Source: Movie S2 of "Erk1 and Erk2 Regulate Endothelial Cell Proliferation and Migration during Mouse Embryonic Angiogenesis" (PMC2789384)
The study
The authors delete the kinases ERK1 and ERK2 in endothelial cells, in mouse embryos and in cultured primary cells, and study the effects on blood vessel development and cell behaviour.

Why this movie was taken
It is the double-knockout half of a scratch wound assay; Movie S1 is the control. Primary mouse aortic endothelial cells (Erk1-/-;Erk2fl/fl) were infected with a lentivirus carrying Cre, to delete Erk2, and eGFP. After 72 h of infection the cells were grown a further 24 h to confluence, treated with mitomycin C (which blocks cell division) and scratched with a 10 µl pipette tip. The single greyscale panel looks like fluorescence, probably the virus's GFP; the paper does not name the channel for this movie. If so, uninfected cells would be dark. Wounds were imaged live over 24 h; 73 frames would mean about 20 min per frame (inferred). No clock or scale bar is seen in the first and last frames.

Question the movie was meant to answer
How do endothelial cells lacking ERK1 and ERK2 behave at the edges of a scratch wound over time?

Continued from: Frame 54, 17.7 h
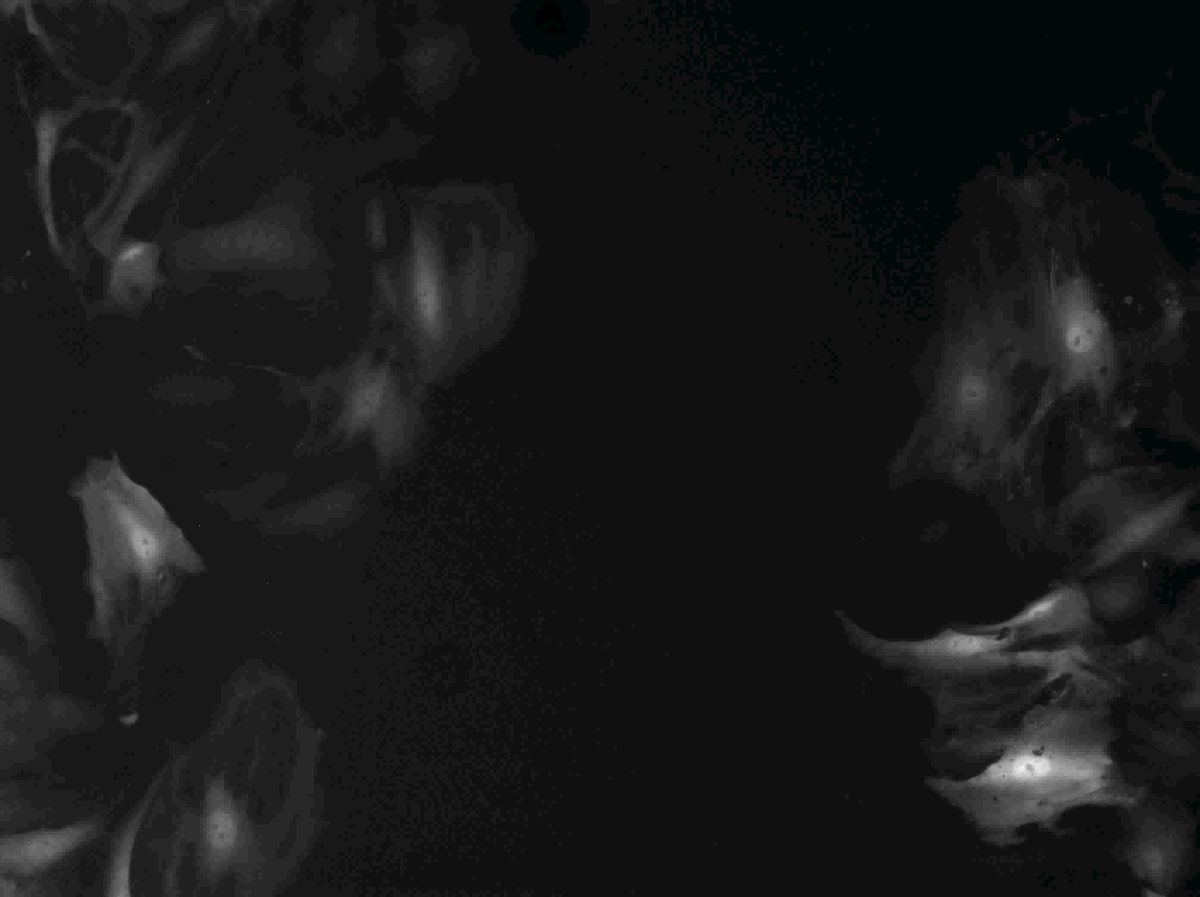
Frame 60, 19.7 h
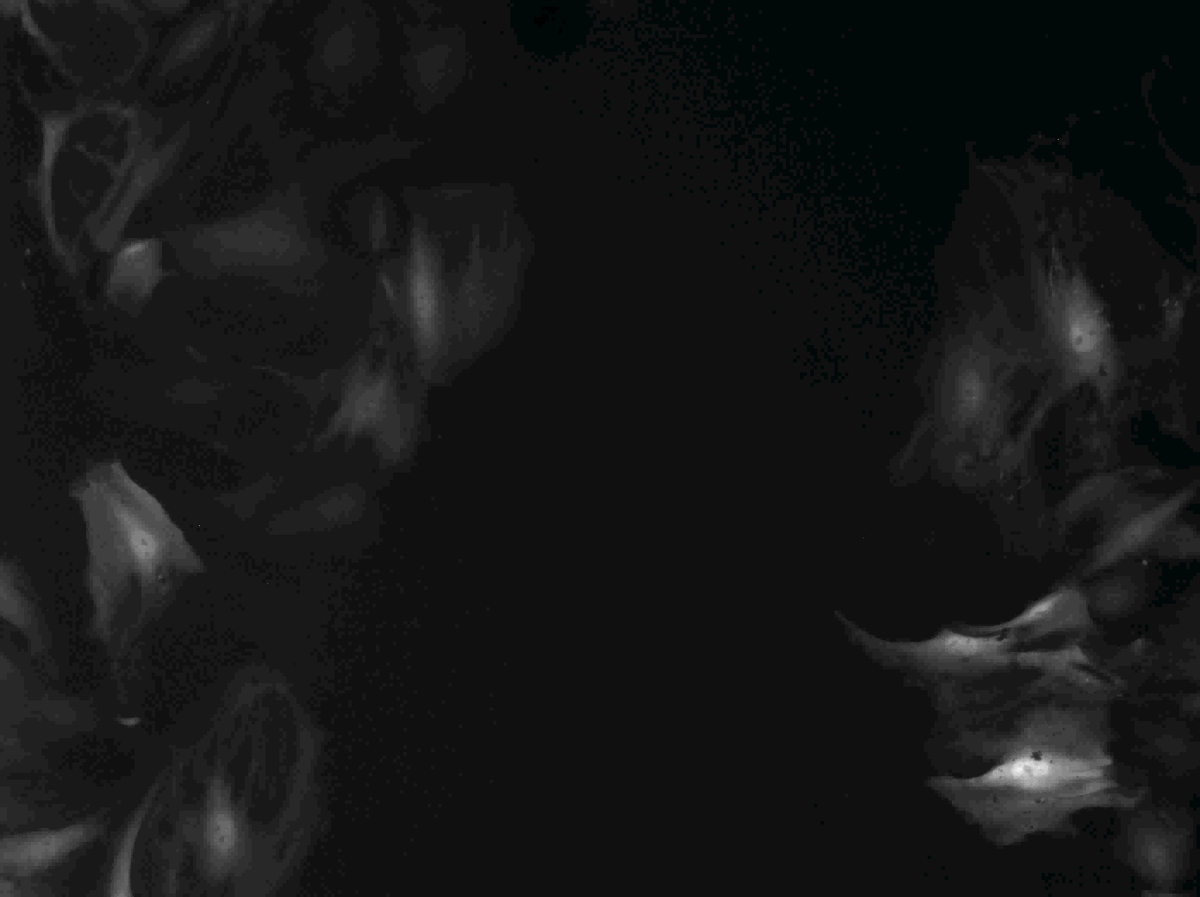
The two brightest edge cells reseal the cytoplasm between them, so the cleft reported at 17.7 h was reversible. It is still distinct at 18.0 h, shrinks over the next 40 minutes, and an almost even sheet covers it by 19.0 h and remains at 19.7 h. Renewed spreading of the cell with the brightest nucleus, probably driven by actin polymerization, could refill it as local tension eases; one cell sliding over its neighbour would look similar. Recovery within about an hour makes lasting loss of contact unlikely.

That cell thus appears able to repair thin areas without ERK1/2, but its nucleus and wound-side corner stay put. Near the nucleus, small dark pockets give way to one larger spot, perhaps merging vacuoles, while its lower border loses some of its raggedness as that rim probably re-spreads or evens out.

The neighbouring process still holds its tip, and neither labelled margin advances. Nearly 20 hours in, protrusive activity seems to go into local repair rather than closure.

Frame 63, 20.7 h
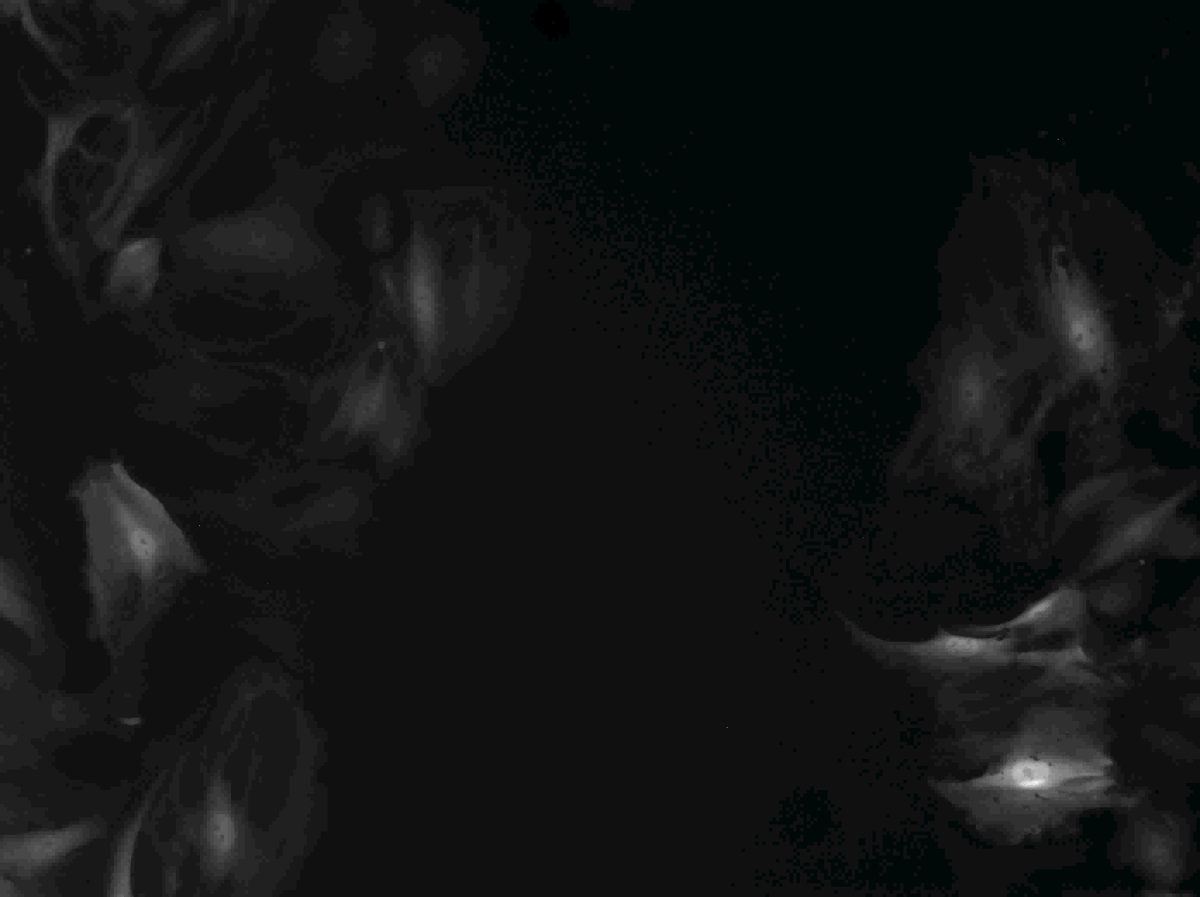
The cell that released its rear shrinks the dark spot beside its nucleus and reshapes its rear, with no step toward the gap. The spot is large at 19.7 h, breaks into a few tiny pockets by 20.0 h and is a single small pocket at 20.7 h. Such quick shrinkage fits a brief opening in thin cytoplasm that mostly refilled, or a vacuole that partly collapsed or fused with the plasma membrane, so a stable merged vacuole is less secure. The nucleus meanwhile stands out as a clearer oval in almost the same place, with cytoplasm gathered in a bright crescent along one side. Behind it, away from the wound, a lens-shaped dark slit widens in the cell's trailing cytoplasm. Cytoplasm is probably shifting toward the nucleus as the rear thins under tension, although focus could contribute.

The resealed sheet between this cell and its neighbour stays continuous, so that repair has now lasted more than an hour and a half. The neighbour's process keeps its tip. The skirts of cells on both margins fade together as the whole field dims, so this is not retraction. Nearly 21 hours in, the wound is still open and neither labelled margin advances during this hour.

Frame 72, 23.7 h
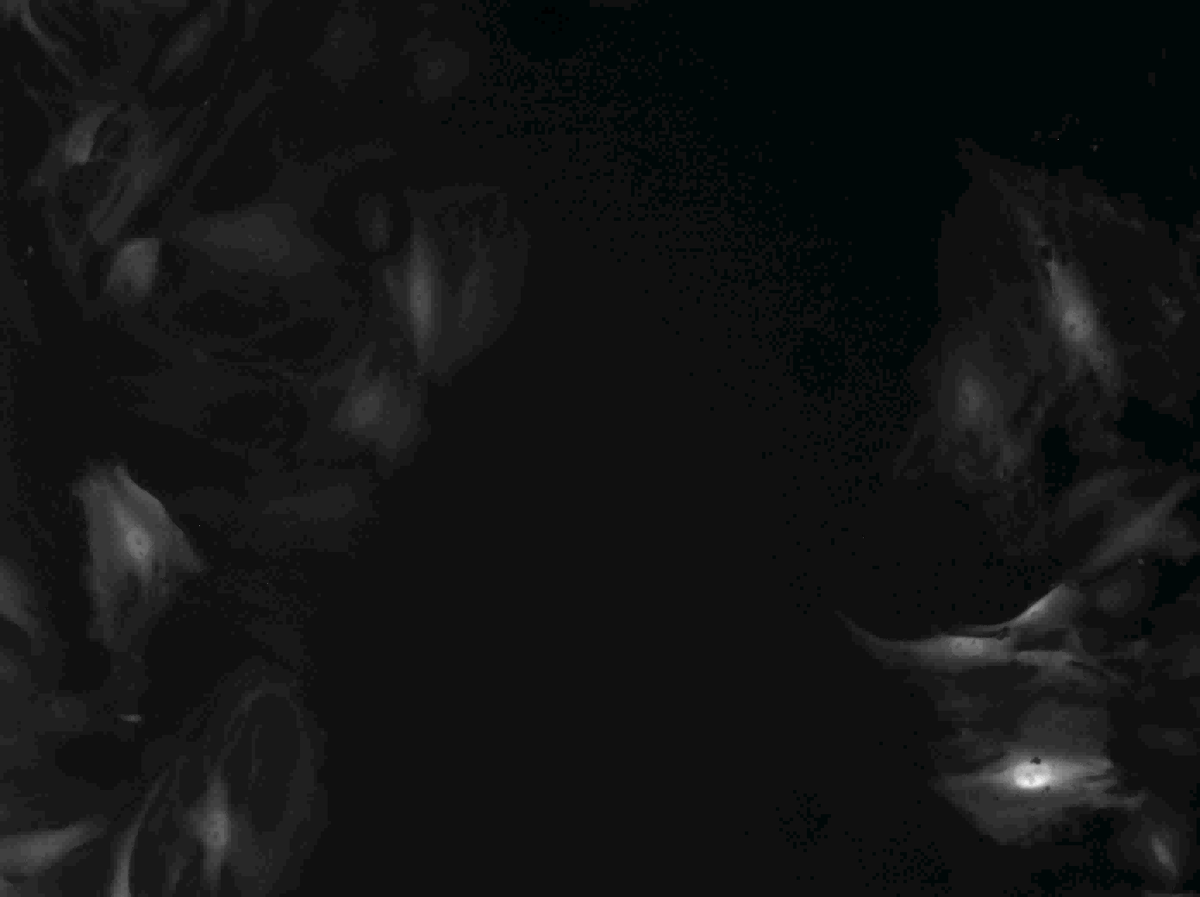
The double-knockout cells keep reshaping to the end, but no front gains clear ground. High on the margin with the tapering process, the broad cell draws in its upper border from a flat top to a slanted edge, mostly between about 21.3 and 22.7 h, leaving specks that may be retraction remnants. Its nucleus slides along the margin more than toward the gap, and the faint front ahead of it stays almost where it was. Local retraction thus reorients this cell without a new protrusion, so the ground it took in the first hours is being held rather than extended.

The cell with the tapering process remodels its rear: a broad lobe narrows into a taut arm, while a lower branch lengthens into a thin tail away from the wound. Its tip holds. Its neighbour with the brightest nucleus fills out its lower skirt without moving its nucleus, and the small dark pocket beside that nucleus enlarges again by 21.7 h, so that spot opens and shrinks repeatedly. Deep in the opposite sheet, the bright rim beside a large hole gathers into a compact body from about 21.3 h onward, probably by recoil or contraction.

Motility thus seems inefficient rather than absent.

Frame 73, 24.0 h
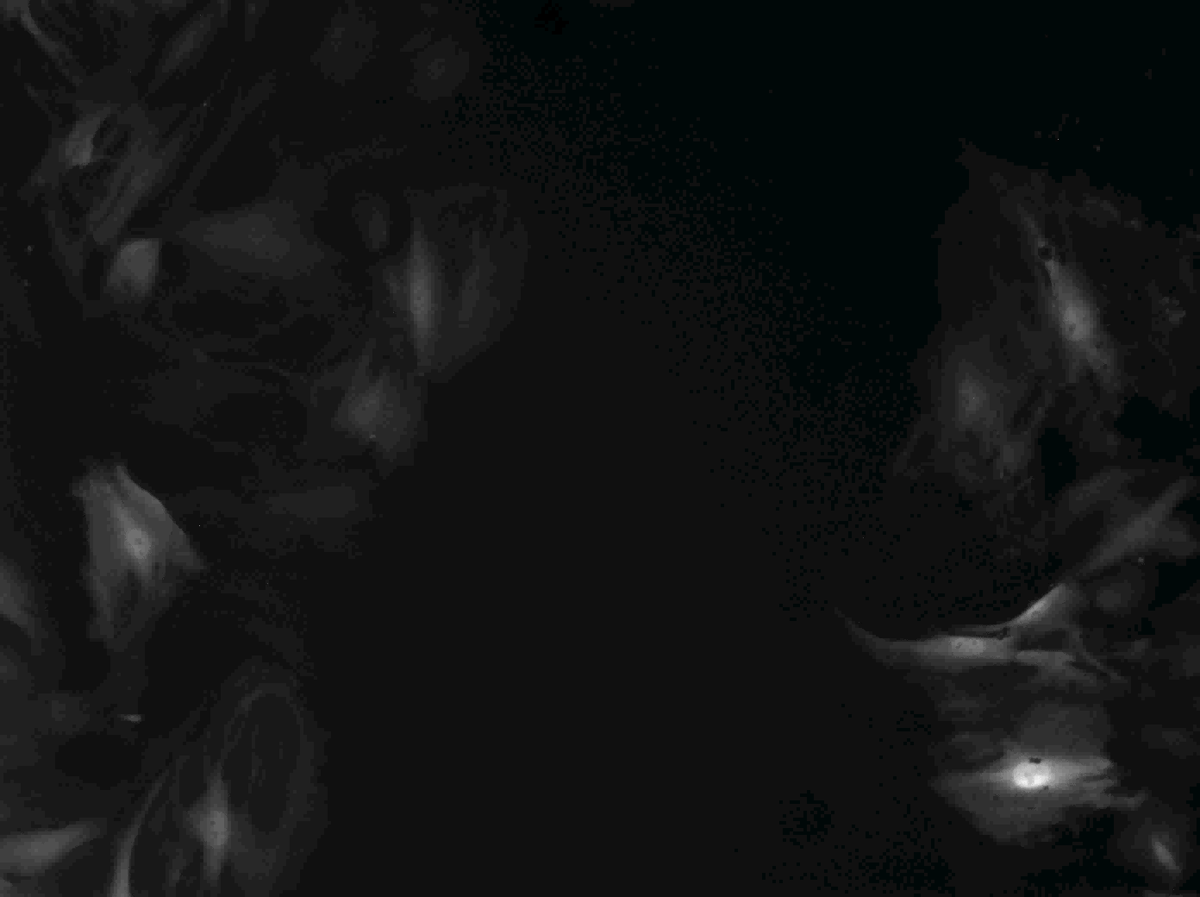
The sheet ends the 24 hours with its wound still wide open, and the last 20 minutes bring no clear movement. The broad sheet high on the margin keeps the ground it gained mainly in the first nine or ten hours, the tapering process holds its tip and the cell with the brightest nucleus stays in place. The thin tail and dark pockets look crisper, probably because focus is slightly sharper. The only broad change in the gap is a shift in background, with no labelled cell entering.

Over the whole movie, these presumed double-knockout cells contract, release adhesions, refill thin areas and protrude locally, but rarely turn this into net forward movement. The gap is narrower by about a fifth where the upper sheet spread and almost unchanged elsewhere. In the wild-type control recording, cells from the two sides meet along part of the wound between about 8 and 12 h and are scattered right across it by 12 h. The contrast fits a defect in coordinating adhesion turnover with polarity, a role in which ERK1/2 acts in other cells by promoting paxillin release from adhesions [PMC5316197], though neither process is labelled here. With division blocked, the open wound points to poor migration and spreading. Tying it to ERK loss still rests on one pair of recordings whose cells differ in apparent size.

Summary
In a wounded endothelium, freed edge cells normally extend lamellipodia, grip the substrate, pull the body forward and release the rear. In other cells ERK1/2 supports adhesion turnover, partly by promoting paxillin release from adhesions [PMC5316197]. Here, with division blocked, closure must come from migration and spreading.

The presumed double-knockout cells stay active but cover little ground. The main advance is early and local: from 1.3 h a thin sheet spreads into the wound high on the tapering cell's margin, gains about two nuclear widths by 4 h and about three by 10 h, then nearly stops. A second-row nucleus behind it follows by more than a nuclear width over the day. Elsewhere a few edge nuclei creep forward less, and the tapering cell's nucleus slips back while its process keeps its tip for 24 h. The cell with the brightest nucleus detaches its tail by 4.7 h, thins its wound-side margin between about 10.7 and 13.3 h, then shifts backward until 16.0 h. A cleft between it and its neighbour opens by 16.7 h and reseals by 19.0 h. The wound ends wide open.

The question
Endothelial cells presumed to lack ERK1/2 contract, release adhesions, repair thin areas and sometimes protrude, but they leave the wound open at 24 h: it is about a fifth narrower where the upper sheet spread and almost unchanged elsewhere. The 0.0, 4.0, 10.7 and 24.0 h frames show this best. The 4.3–4.7 h and 16.7–19.0 h frames show that the cells remain capable of detachment and respreading.

In the wild-type control movie, both margins are moving by 3 h, the gap has lost a third to more than half of its width by 7 h, and cells are scattered right across it by 12 h. The movie thus answers the descriptive question clearly for labelled cells, and the contrast supports a migration defect. Cause remains less certain: this is one pair of recordings without scale bars, the control cells look about half to two-thirds as large, ERK2 loss is not shown, and dark, uninfected cells could be missed.

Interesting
1. The tapering process holds its tip for 24 h while its nucleus slips back and its rear reshapes. Its adhesions may turn over too slowly, or protrusion and retraction may balance there. The stability is clear; the cause is a guess. Imaging and photobleaching tagged paxillin in control and knockout cells would test it.

2. Thin cytoplasm opens and refills within a few hours, most clearly between 16.3 and 19.0 h. Junction-associated intermittent lamellipodia, which restore contacts where endothelial gaps form [PMC12454053], could do this without ERK1/2. I am fairly sure of the resealing, less sure whether it is within one cell or between two. LifeAct, a membrane marker, VE-cadherin and a Rac inhibitor would help.

3. The sheet that gains most ground appears to start from a second-row cell, while many edge cells stall. That cell may have escaped *Erk2* deletion, or the notch in the margin may simply have given it room. The displacement is clear, both explanations speculative. Staining tracked cells for ERK2 afterwards would separate them.

